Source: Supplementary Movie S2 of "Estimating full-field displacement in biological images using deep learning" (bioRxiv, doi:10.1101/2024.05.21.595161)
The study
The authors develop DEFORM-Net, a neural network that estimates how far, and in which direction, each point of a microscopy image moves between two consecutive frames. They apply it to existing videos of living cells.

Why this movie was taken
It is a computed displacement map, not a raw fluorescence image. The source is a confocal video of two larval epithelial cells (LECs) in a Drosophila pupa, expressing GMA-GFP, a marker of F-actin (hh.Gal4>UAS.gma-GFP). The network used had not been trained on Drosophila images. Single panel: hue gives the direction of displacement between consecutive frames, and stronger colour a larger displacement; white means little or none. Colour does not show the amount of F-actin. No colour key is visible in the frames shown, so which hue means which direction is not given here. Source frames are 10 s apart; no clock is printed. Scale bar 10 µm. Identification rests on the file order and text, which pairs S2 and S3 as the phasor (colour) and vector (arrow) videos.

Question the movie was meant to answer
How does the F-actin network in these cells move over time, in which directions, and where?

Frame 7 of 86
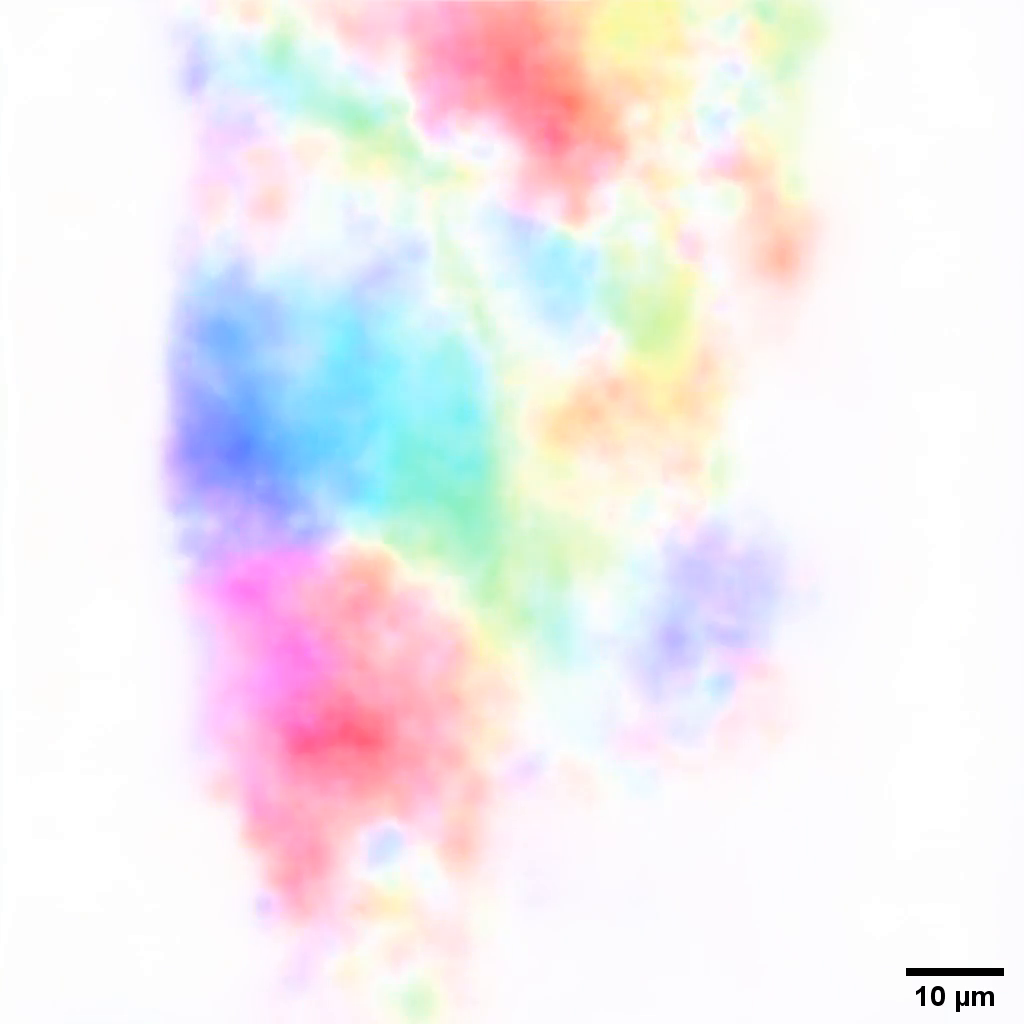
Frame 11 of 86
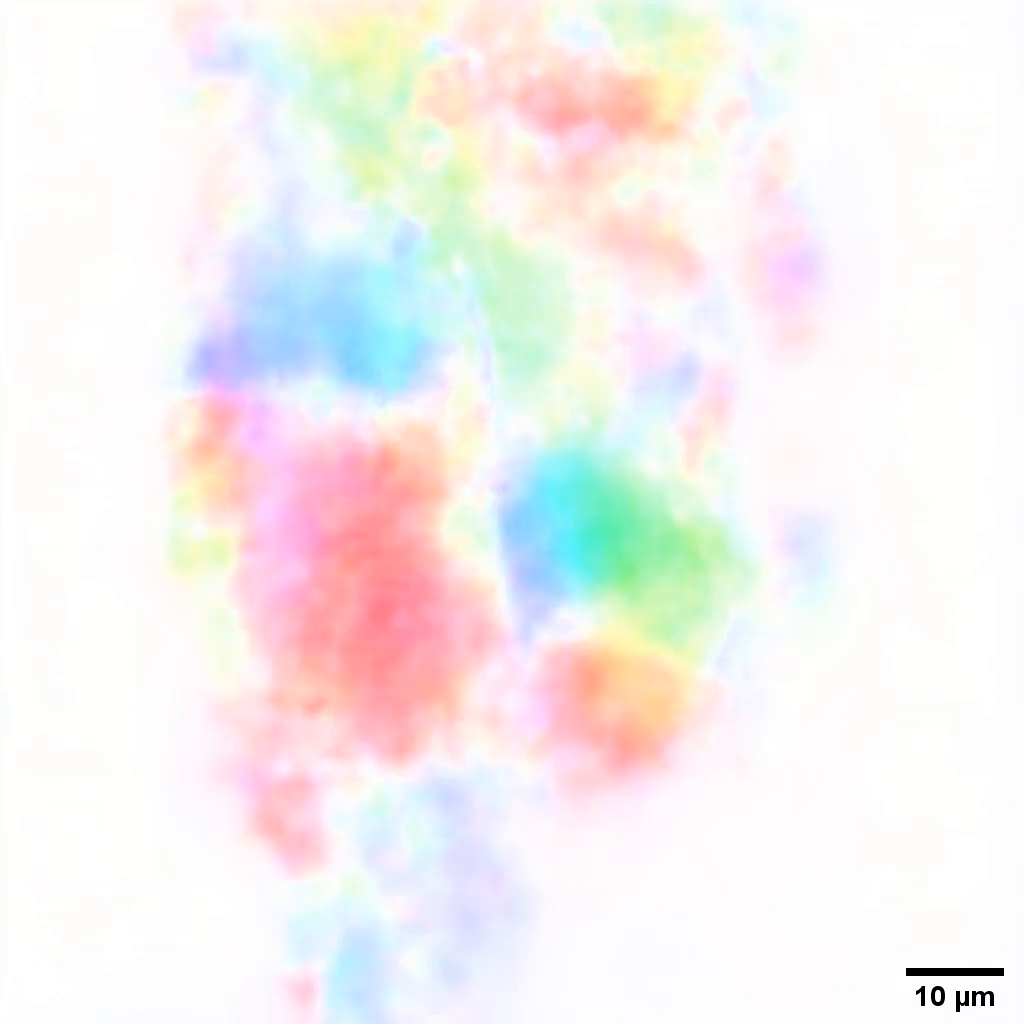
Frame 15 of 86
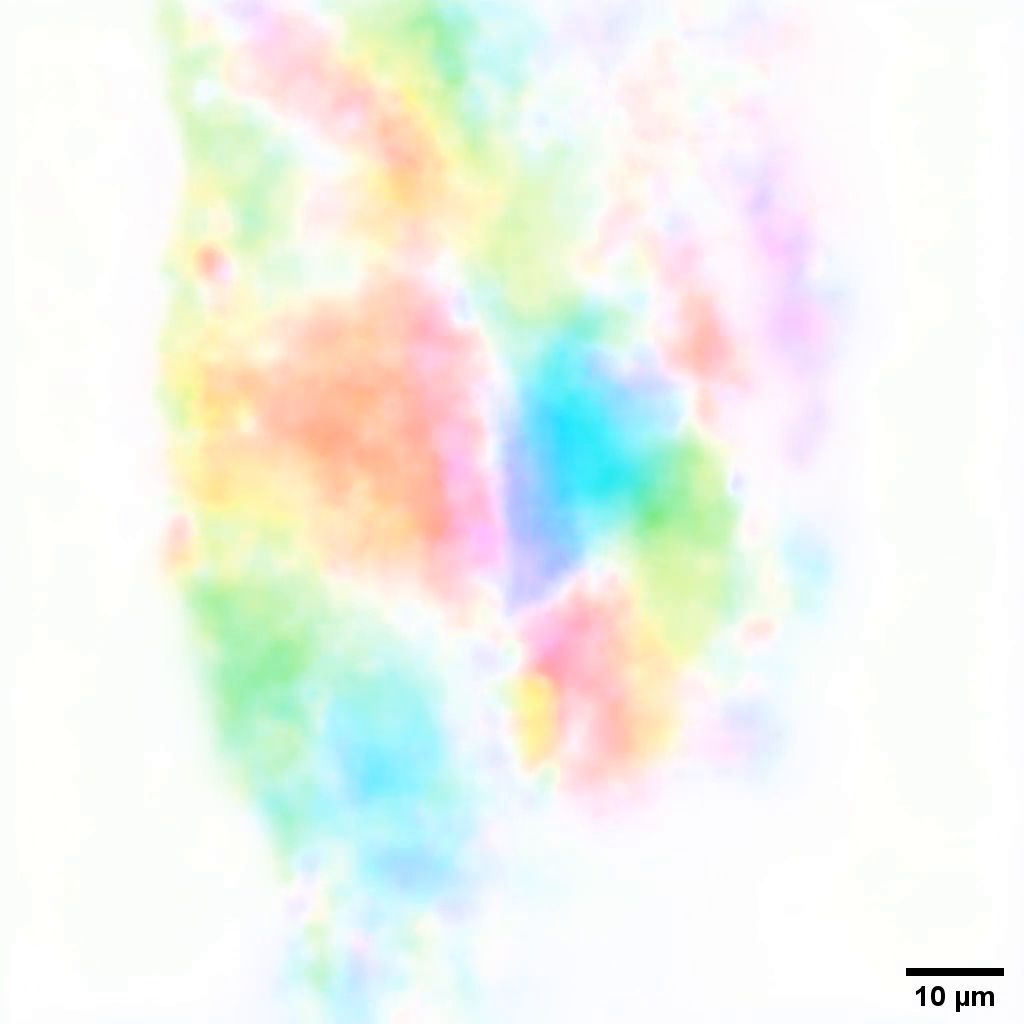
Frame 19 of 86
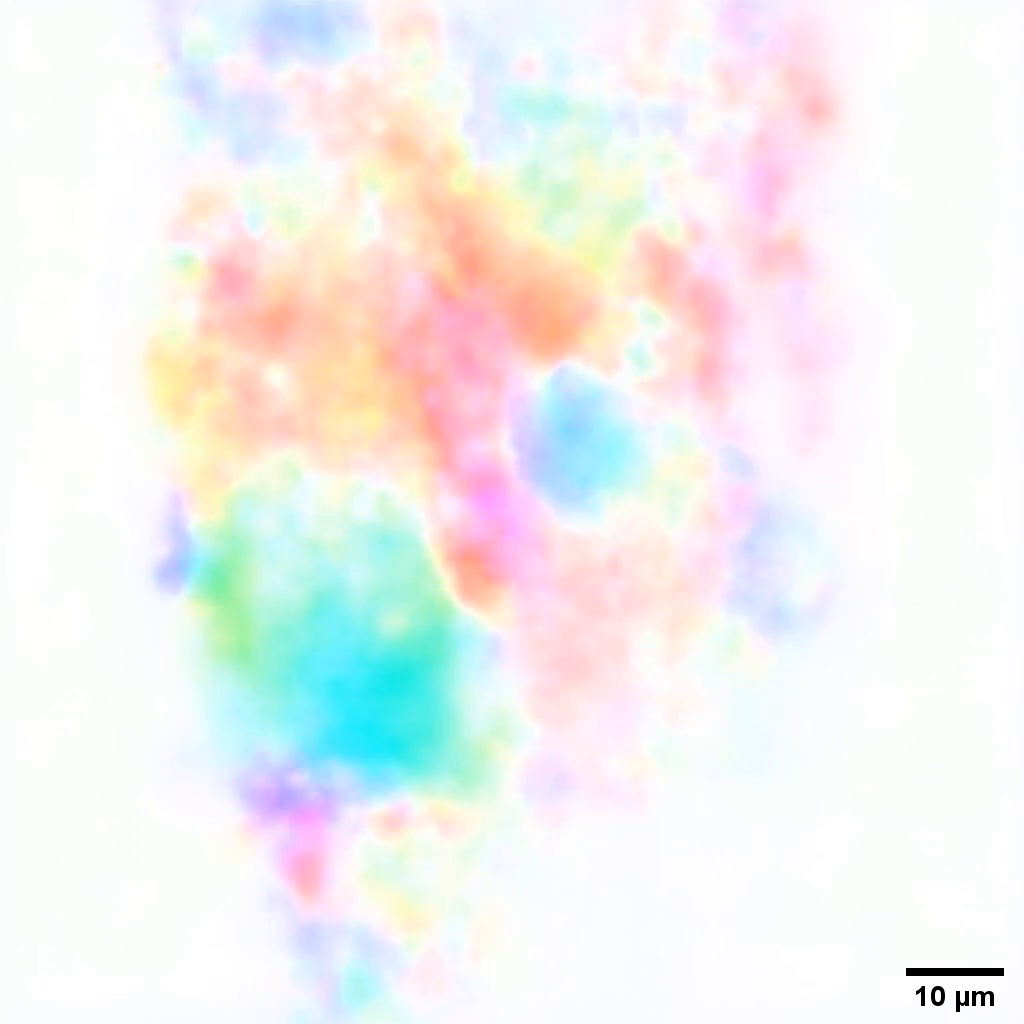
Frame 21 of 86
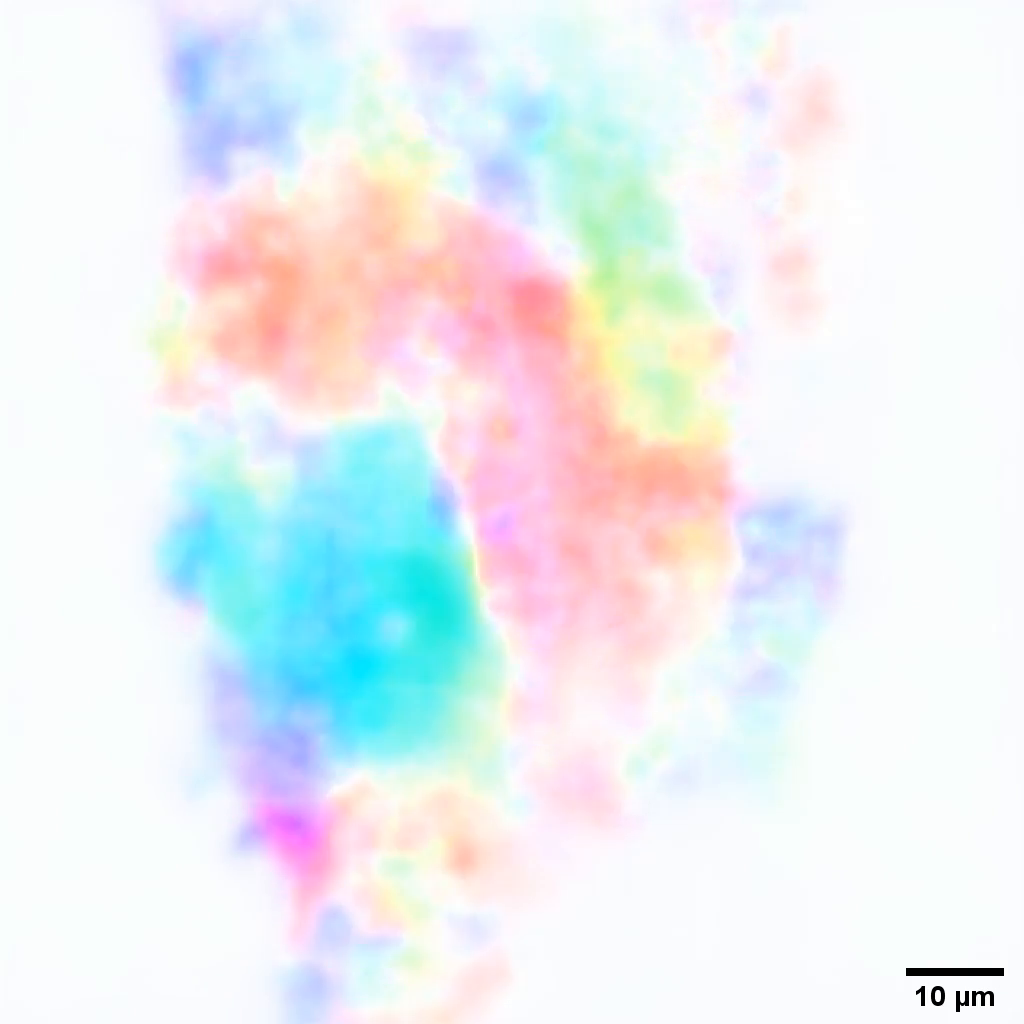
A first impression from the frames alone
Actin motion does not simply reverse each cycle; its direction turns in the same order every time. In each downward episode (about 15-30, 37-53, 57-73) the direction code moves through the same sequence. It begins as motion toward the outer side, becomes downward, then tilts toward the seam. In upward episodes (about 7-19, 25-40, 46-65, 64-82) the direction drifts on in the same rotational order, with interruptions during brief sideways steps such as 57-59. Directions are taken from the paired arrow video cited in the notes, because this map has no key; the repeated order itself is visible. Patches of cortex may therefore trace loops rather than back-and-forth lines. Simplest explanation: fronts cross obliquely or the focus passes nearer the seam, and the seam-side strip seems to turn the opposite way. A cell-scale chiral actomyosin torque is more speculative.

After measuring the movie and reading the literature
Passing contraction wave makes cortical actin trace loops
In one fly larval skin cell with four successive contraction waves, actin patches beside the wave's path looped round instead of just moving back and forth, turning opposite ways on its two sides, as wave geometry predicts; the paper already draws some of these looping tracks.

Two limits first. This is one cell followed through four cycles, and nothing perturbs contractility, so the cause is inferred. And 'the same order every time' is too strong: 372 of 421 reversals (88%) at body grid points turn counter-clockwise, 83% without smoothing.

Larval epithelial cells of the fly abdomen contract in pulses. In the left cell a contraction starts low and climbs, about every 205 s. The first reader proposed that the cortex does not simply move down and up but turns through the same directions each cycle.

Decoded with the colour wheel of Fig 6b, direction in the left body winds counter-clockwise through about four turns. Beside the seam the net turn is clockwise, though half its reversals are unresolved in raw data. The map repeats between halves of the movie (r=0.88). The region average fails around the sideways steps at frames 57-59, and near the wave's path motion mostly just flips. A surrogate test on the region mean is not significant (p=0.15). Cross-correlating the actin image without the network agrees at strong points but not at several weak ones.

The reader's simplest explanation fits best. A focus passing upward pulls a point on its left down, then right, then up; on its right the order is mirrored. Moving the instantaneous flow upward predicts the rotation map (r=0.92), although it explains only 46% of the change over time. The curl-free flow alone reproduces the map (r=0.89). The decisive test is a wave going the other way. In the second cell the wave runs downward in frames 43-84, and the left-right difference in turning is reversed in both cycles, whereas it keeps its sign in four of four cycles of the first cell. In the separate myosin movie three of four windows follow this rule, with poor wave fits, and no sense persists. A fixed chirality as the main cause is therefore unlikely.

Not explained: the no-rotation line lies 4-8 um to the seam side of the convergence centre, clockwise turning dominates the upper cell, and mean curl of the first cell is positive in all four cycles. Seam drag, slow tissue rotation or a small chiral bias remain possible.

The paper reports wave-like motion on a line where loops cannot appear, and Fig 4a,c draws manually tracked loops in this video without comment. Figs 2, 3 and 5 show single frame pairs. The parent study, in the passages read, describes flows and foci but no rotation. The effect is real in this cell, mostly geometric and partly plotted already; what is added is the link between wave direction and turning sense.

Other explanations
Cell-scale chiral torque as the main cause (about 3%): predicts one persistent sense. Against: two senses in cell 1, reversed left-right gradient when the wave goes down in cell 2, mostly irrotational flow. For: mean curl of cell 1 is positive in 4/4 cycles, ~9% of rms curl; cell 2 gives 3 positive and 1 negative. Slow tissue rotation would also do this; not separated.
Seam drag setting the sense by itself (about 6%): the CW strip lies at the seam, and drag could explain the offset of the no-rotation line. Against: the border between senses lies about 15-30 px256 inside the seam, and cell 2 reverses its gradient beside an unchanged seam.
Network artefact or tissue steps (about 2%): independent correlation agrees at strong points, manual tracks loop, interpolating steps changes little.
Chance phase lag over few cycles (about 1% as the whole story): the surrogate test alone cannot exclude it (p=0.15); repeat between halves (r=0.88) and the swap with wave direction oppose it.

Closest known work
Nearest: the source preprint (opened) plots looping tracks (Fig 4a,c) and the longitudinal wave (Fig 6b). Left as new: the map of turning sense and its dependence on wave direction.
PMC7132776, Pulido Companys 2020 (opened, passages): origin of the recordings; actin flows and foci in LECs, ~180 s pulses, advection to foci. No velocity rotation in the passages returned.
PMC5783953, active elastomer and germband cells (opened, passages): moving contractile fronts, nonlinear analysis in one dimension; no transverse loops in those passages.
PMC5636809, surface contraction waves (opened; keyword search no match): travelling contractile band; loops not found.
PMC4753493 (abstract only): travelling waves and vortices in a model actomyosin layer.
PMC4269833 (abstract only): counter-rotating flows from chiral torque in C. elegans, another mechanism.

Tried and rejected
Fixed handedness: rejected by two senses in cell 1, reversal in cell 2 and no persistence in S5. Earlier statement that cell 2 simply lacks a consistent sense: replaced; averaged over the movie it does, because its wave direction changes. Common-mode steps: map unchanged after interpolation. Network artefact: opposed by independent correlation. S5 as a simple repeat: the full-length map looked alike but came mainly from the first half. The first draft understated the offset of the no-rotation line; it is 10-19 px256 against the convergence centroid at y 110-180. First per-reversal script crashed, rewritten. Searches for elliptical paths in contractile cortex found nothing close.

